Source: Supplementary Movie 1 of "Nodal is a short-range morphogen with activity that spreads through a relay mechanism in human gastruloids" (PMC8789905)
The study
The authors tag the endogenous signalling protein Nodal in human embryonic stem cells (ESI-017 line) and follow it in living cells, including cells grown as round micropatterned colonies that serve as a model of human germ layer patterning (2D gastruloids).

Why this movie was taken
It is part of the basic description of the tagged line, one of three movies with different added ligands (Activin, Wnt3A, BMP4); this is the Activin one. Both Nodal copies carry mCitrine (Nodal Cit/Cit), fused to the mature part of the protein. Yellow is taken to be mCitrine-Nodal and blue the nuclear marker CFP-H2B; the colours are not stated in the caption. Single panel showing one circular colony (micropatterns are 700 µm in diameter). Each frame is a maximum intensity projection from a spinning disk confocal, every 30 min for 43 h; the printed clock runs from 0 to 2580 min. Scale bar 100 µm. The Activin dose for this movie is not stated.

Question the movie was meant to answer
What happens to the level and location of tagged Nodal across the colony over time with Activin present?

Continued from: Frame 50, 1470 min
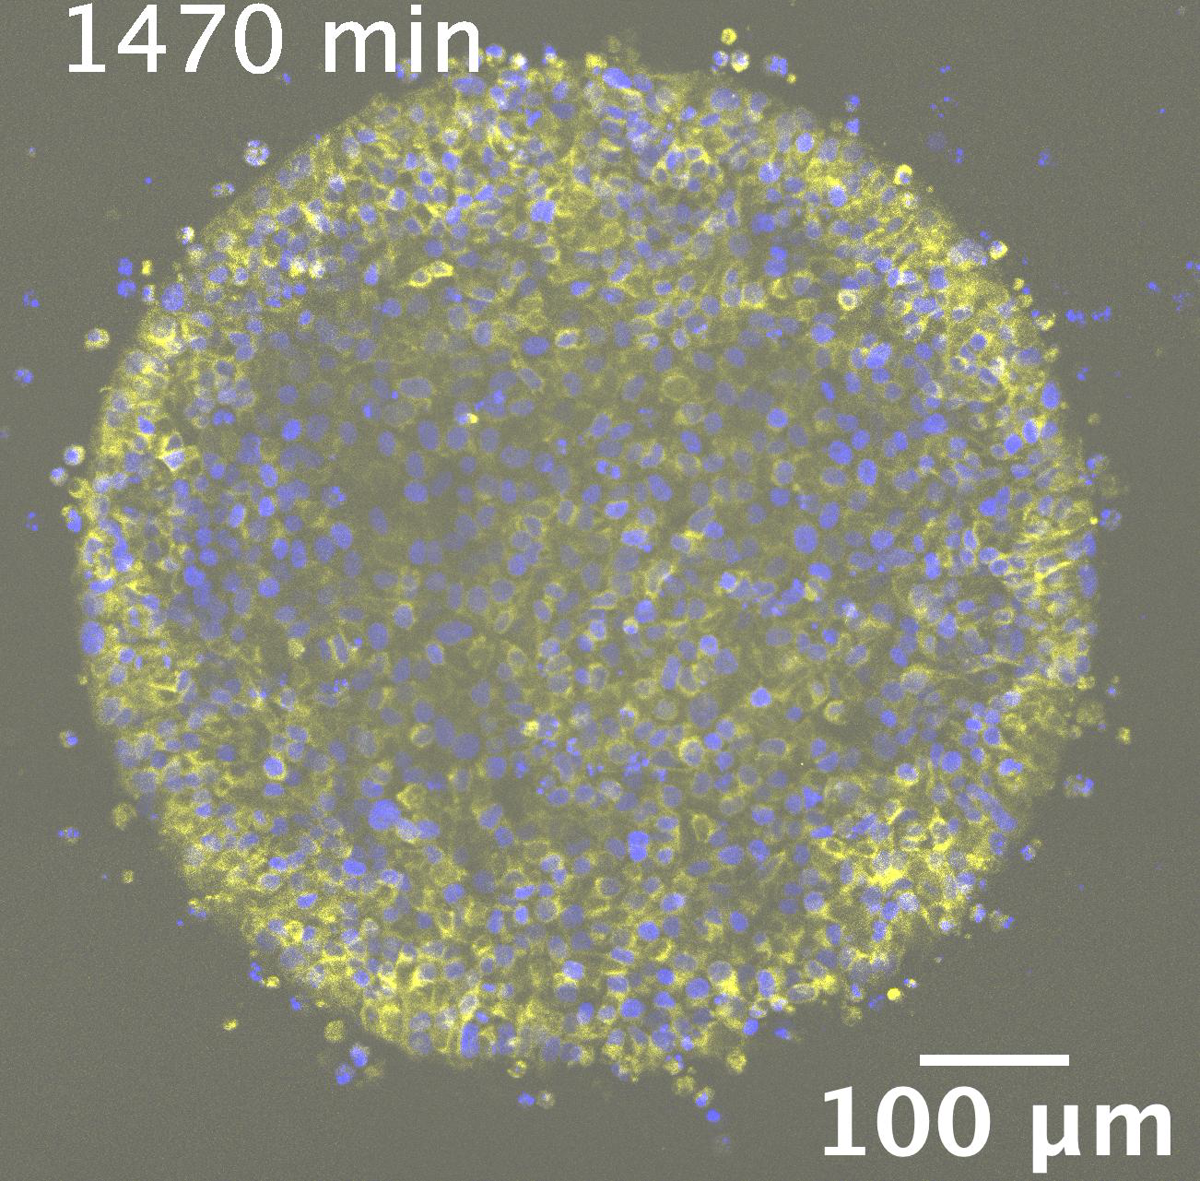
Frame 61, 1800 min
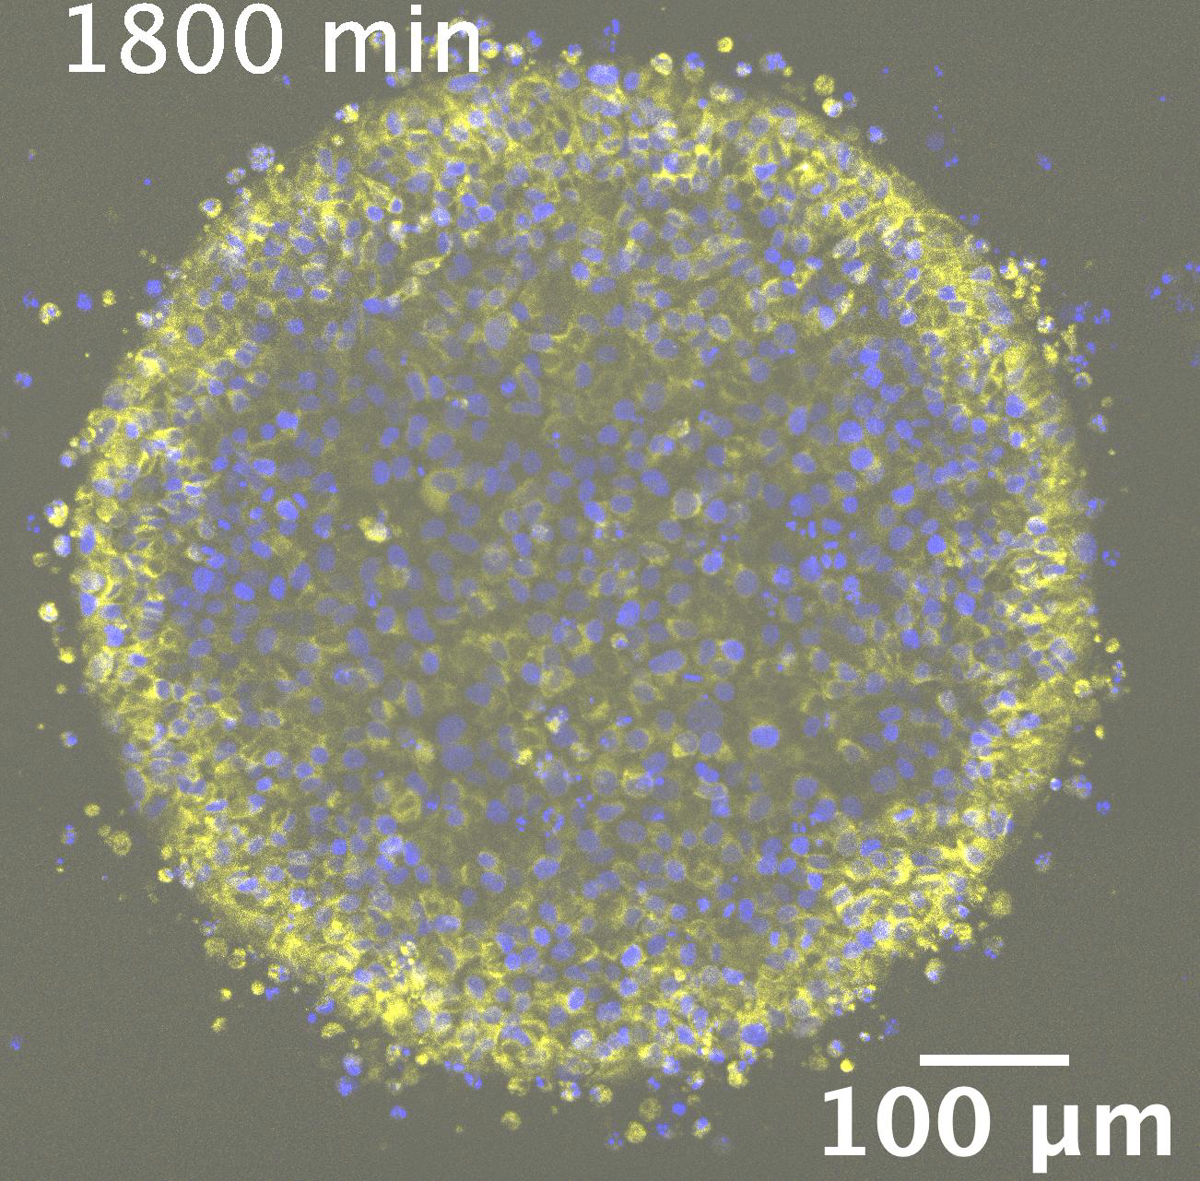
The colony is consolidating Nodal production at its edge while the interior winds down. mCitrine-Nodal in the outer 70 µm gains about a quarter and then levels off, forming a rim about 50-70 µm deep at half height. Inside it, mean signal falls by about 15%, mostly between 1470 and 1710 min, so loss there now exceeds synthesis. The drop is steepest in the centre around 1650-1710 min, where a change in the imaged depth could contribute. Scattered central cells keep faint perinuclear signal, so production is reduced rather than abolished.

Rim Nodal sets off no visible relay: no wave of new producers moves inward. Interior cells may have poor receptor access, be restrained by LEFTY, or have lost competence to express NODAL; the movie cannot separate these. Rim nuclei are only about 10-15% denser in projection than interior ones, although overlap may hide some, while rim Nodal is over twice the interior level, so crowding alone is a poor explanation.

A few interior cells instead become bright throughout the cytoplasm within one 30-min interval. One that does so at 1740 min has collapsed into a compact bright body by 1800 min, so this looks like a dying cell, not new induction. Rounded, often mCitrine-positive bodies accumulate outside the now complete disc.

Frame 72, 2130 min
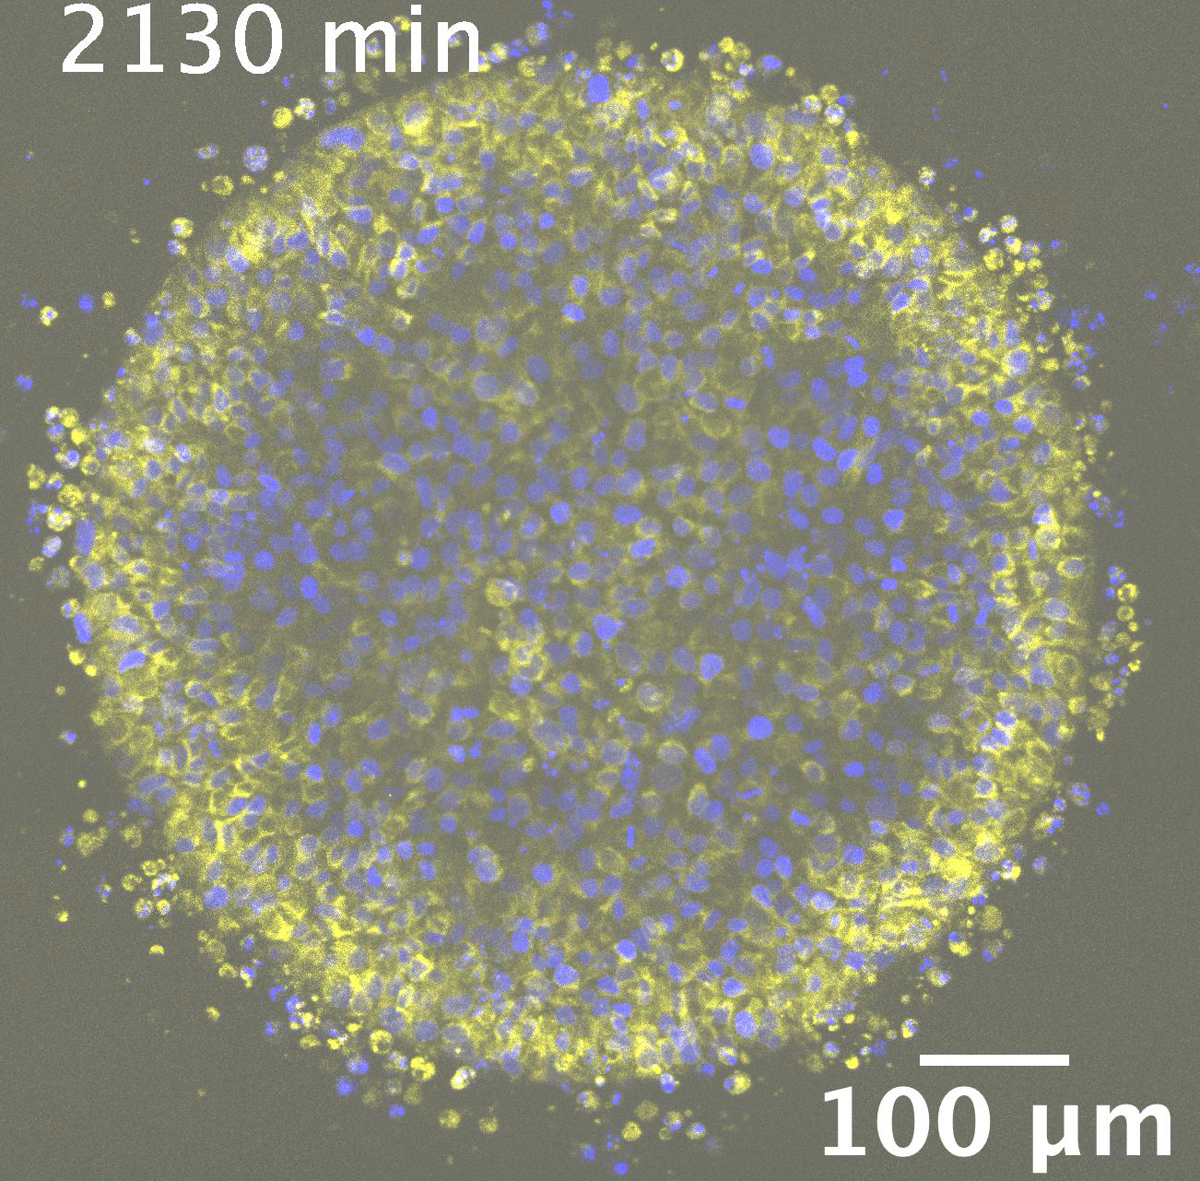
The colony is now mainly maintaining its Nodal pattern. Total rim mCitrine-Nodal is unchanged, and along much of the disc, including the bright patch where the last margin refilled, the inner limit moves by 10 µm or less, so production there probably roughly balances secretion, degradation and dilution. On one side the bright zone becomes more diffuse and slightly deeper, which may mean cell rearrangement, thickening or a little local induction, but not a sustained inward wave.

The interior stays low but is separating into two parts: cells midway between centre and rim continue to fade, while scattered perinuclear signal near the centre recovers modestly. One central cell turns bright throughout its cytoplasm between 1890 and 1920 min, stays so until 2100 min, and at 2130 min is replaced by a cluster of bright rings and small pieces. So sudden a rise followed by break-up suggests a stressed or dying cell, perhaps one failing to secrete its Nodal or autofluorescing, so it is weak evidence for renewed induction. The modest recovery in its neighbours is the better hint that central cells can still make Nodal.

More mCitrine-positive rounded bodies collect in clumps outside the margin, so shedding continues without visibly depleting the rim.

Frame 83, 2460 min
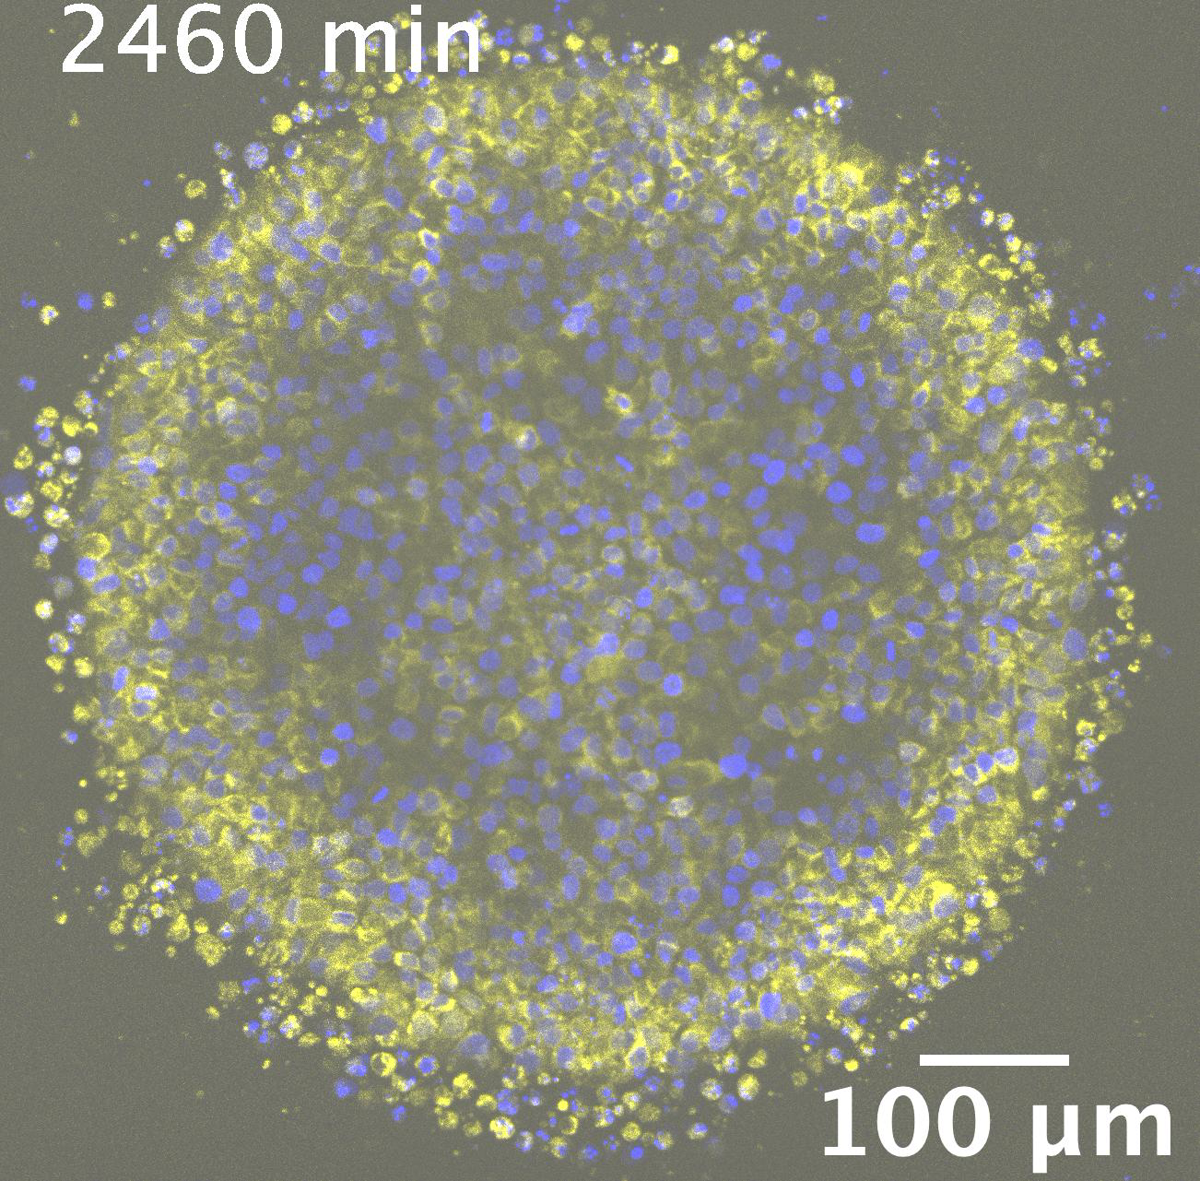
The colony keeps its Nodal-rich rim for another five and a half hours, but the rim slowly broadens. Its half-height depth grows from about 60 to 70 µm, by 10-20 µm along several stretches and little elsewhere, while its peak dips slightly, so total rim mCitrine-Nodal is unchanged. Rim cells look grainier and are outlined less crisply, which fits thickening or rearranging tissue; modest local induction is also possible. At only about 2-4 µm per hour this is no relay wave: Nodal-dependent SMAD2/3 activity crosses BMP4-treated colonies at about 10 µm per hour in other work (PMC6398983).

The interior continues to separate. Cells midway between centre and rim fade further on both flanks and become the dimmest, while mid-colony cells keep weak perinuclear Nodal at a steady level. The remains of the central cell that broke up persist to about 2250 min and then clear, and they seed no spreading group of producers. A purely edge-graded loss of receptor access would not readily explain a centre brighter than the tissue around it.

Rounded, often mCitrine-positive bodies keep accumulating, most heavily along the lower margin, so shedding continues while the rim persists.

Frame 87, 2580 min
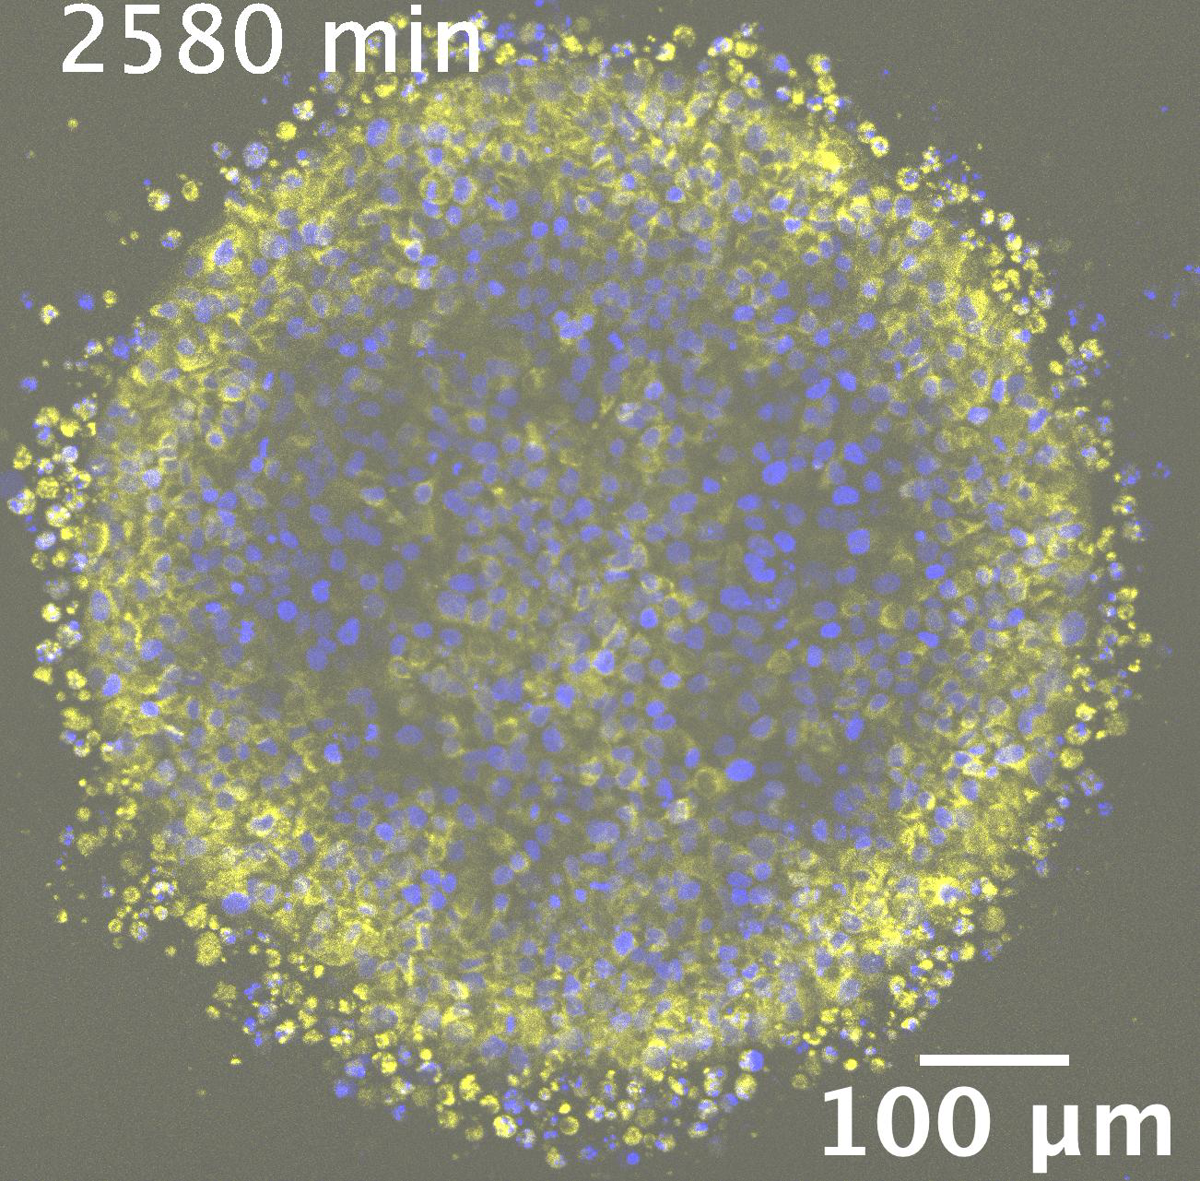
The colony ends the movie with its pattern intact, and no new event occurs in these last two hours. Rim cells keep strong mCitrine-Nodal while shifting and changing shape, so continued synthesis probably balances secretion, degradation and dilution. Patches blur and sharpen without a consistent decline, giving little support to falling rim production in this interval.

A weak central patch also persists, separated from the rim by dim flanks. One cell beside its lower part holds perinuclear Nodal throughout, rounding from a streak into a ring, which fits low, sustained production in some interior cells.

Over 43 h with Activin, Nodal rose after about 3 h almost everywhere. It then fell by about a third midway between centre and rim and less in the centre, while the outer zone stayed high and its inner limit crept inward without a travelling wave. Whether restricted receptors, LEFTY or cell fate causes that bias needs SMAD2/3, LEFTY and fate measurements, plus an untreated colony.

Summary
Human embryonic stem cells both make and sense Nodal. In other work, Activin and Nodal act through SMAD2/3 to induce NODAL and its inhibitor LEFTY; the SMAD4 response to Activin is transient but NODAL transcription is sustained (PMC6398983). At 0 min the colony fills its disc with no detectable mCitrine-Nodal. The signal appears at about 180-210 min, a delay consistent with transcription, translation and mCitrine maturation, then climbs in interior and edge alike until about 1080 min. Bright perinuclear rims suggest much of it is in the secretory pathway.

Meanwhile the sheet retracts into lobes, losing about 17% of its area by 660 min, and cells refill nearly the whole disc by 1440-1470 min. From about 1110 min the outer zone keeps brightening while the interior levels off; the interior then fades mainly after 1470 min, leaving a rim about 50-70 µm deep at half height by 1800 min. That rim persists to 2580 min with little change in total signal while broadening by 10-20 µm in places, so synthesis there probably balances loss. No travelling front appears. Receptor access, LEFTY feedback or cell fate could each cause the edge bias.

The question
With Activin present, Nodal rises almost everywhere, then falls inside and stays high at the edge. The frames at 0 and 660 min show the scattered rise, 1470 min the emerging rim, and 2130 and 2580 min its persistence without an inward wave.

The movie answers the descriptive question clearly for tissue-scale level and position in this one colony, but only partly overall. Rim nuclei are only modestly denser in projection while rim Nodal is over twice the interior level, so crowding alone is unlikely to explain the contrast, but tissue thickness is not resolved. Intracellular, surface and secreted Nodal cannot be separated; ligand diluted in the medium would be missed. A companion BMP4 colony shows almost no Nodal during the first 15 h, so the early rise is not a general effect of culture or imaging, but without an untreated colony its assignment to Activin is not complete. A companion Wnt3A colony also ends with more Nodal in its outer zone, so edge bias is not unique to Activin. Its cause is untested.

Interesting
1. Interior Nodal is not simply graded from the edge: at 2580 min a weak central patch sits inside dimmer flanks, which lost about half their signal after 1470 min. Local signalling, density or fate could differ there. I am moderately sure of the pattern, less that it reflects expression, since tissue thickness and imaged depth may contribute. Optical sections, NODAL and LEFTY in situ hybridisation and replicate colonies would test it.

2. The sheet retracts and recovers while Nodal first rises. The companion Wnt3A and BMP4 colonies also retract, by about 8% and 15%, and recover, the BMP4 one with hardly any Nodal. A shared response to medium change, handling or imaging is therefore more likely than an Activin effect. I am confident it happens, unsure of the cause. Untreated colonies, with and without myosin inhibition, would separate these.

3. Rounded, often mCitrine-positive bodies collect outside the margin, from about 30 at 1230 min to about 150 by the end, against roughly 25 in the Wnt3A colony and almost none in the BMP4 colony. Rim cells may be dying or extruded, perhaps carrying Nodal away. A few interior cells also turn bright suddenly and then break up. Accumulation is clear; rim origin is likely but not tracked. Bodies shed by the BMP4 colony are almost all mCitrine-negative, which argues against autofluorescence alone, but each condition is one colony. Caspase and viability dyes, an untagged line and mosaic tracking would test this.

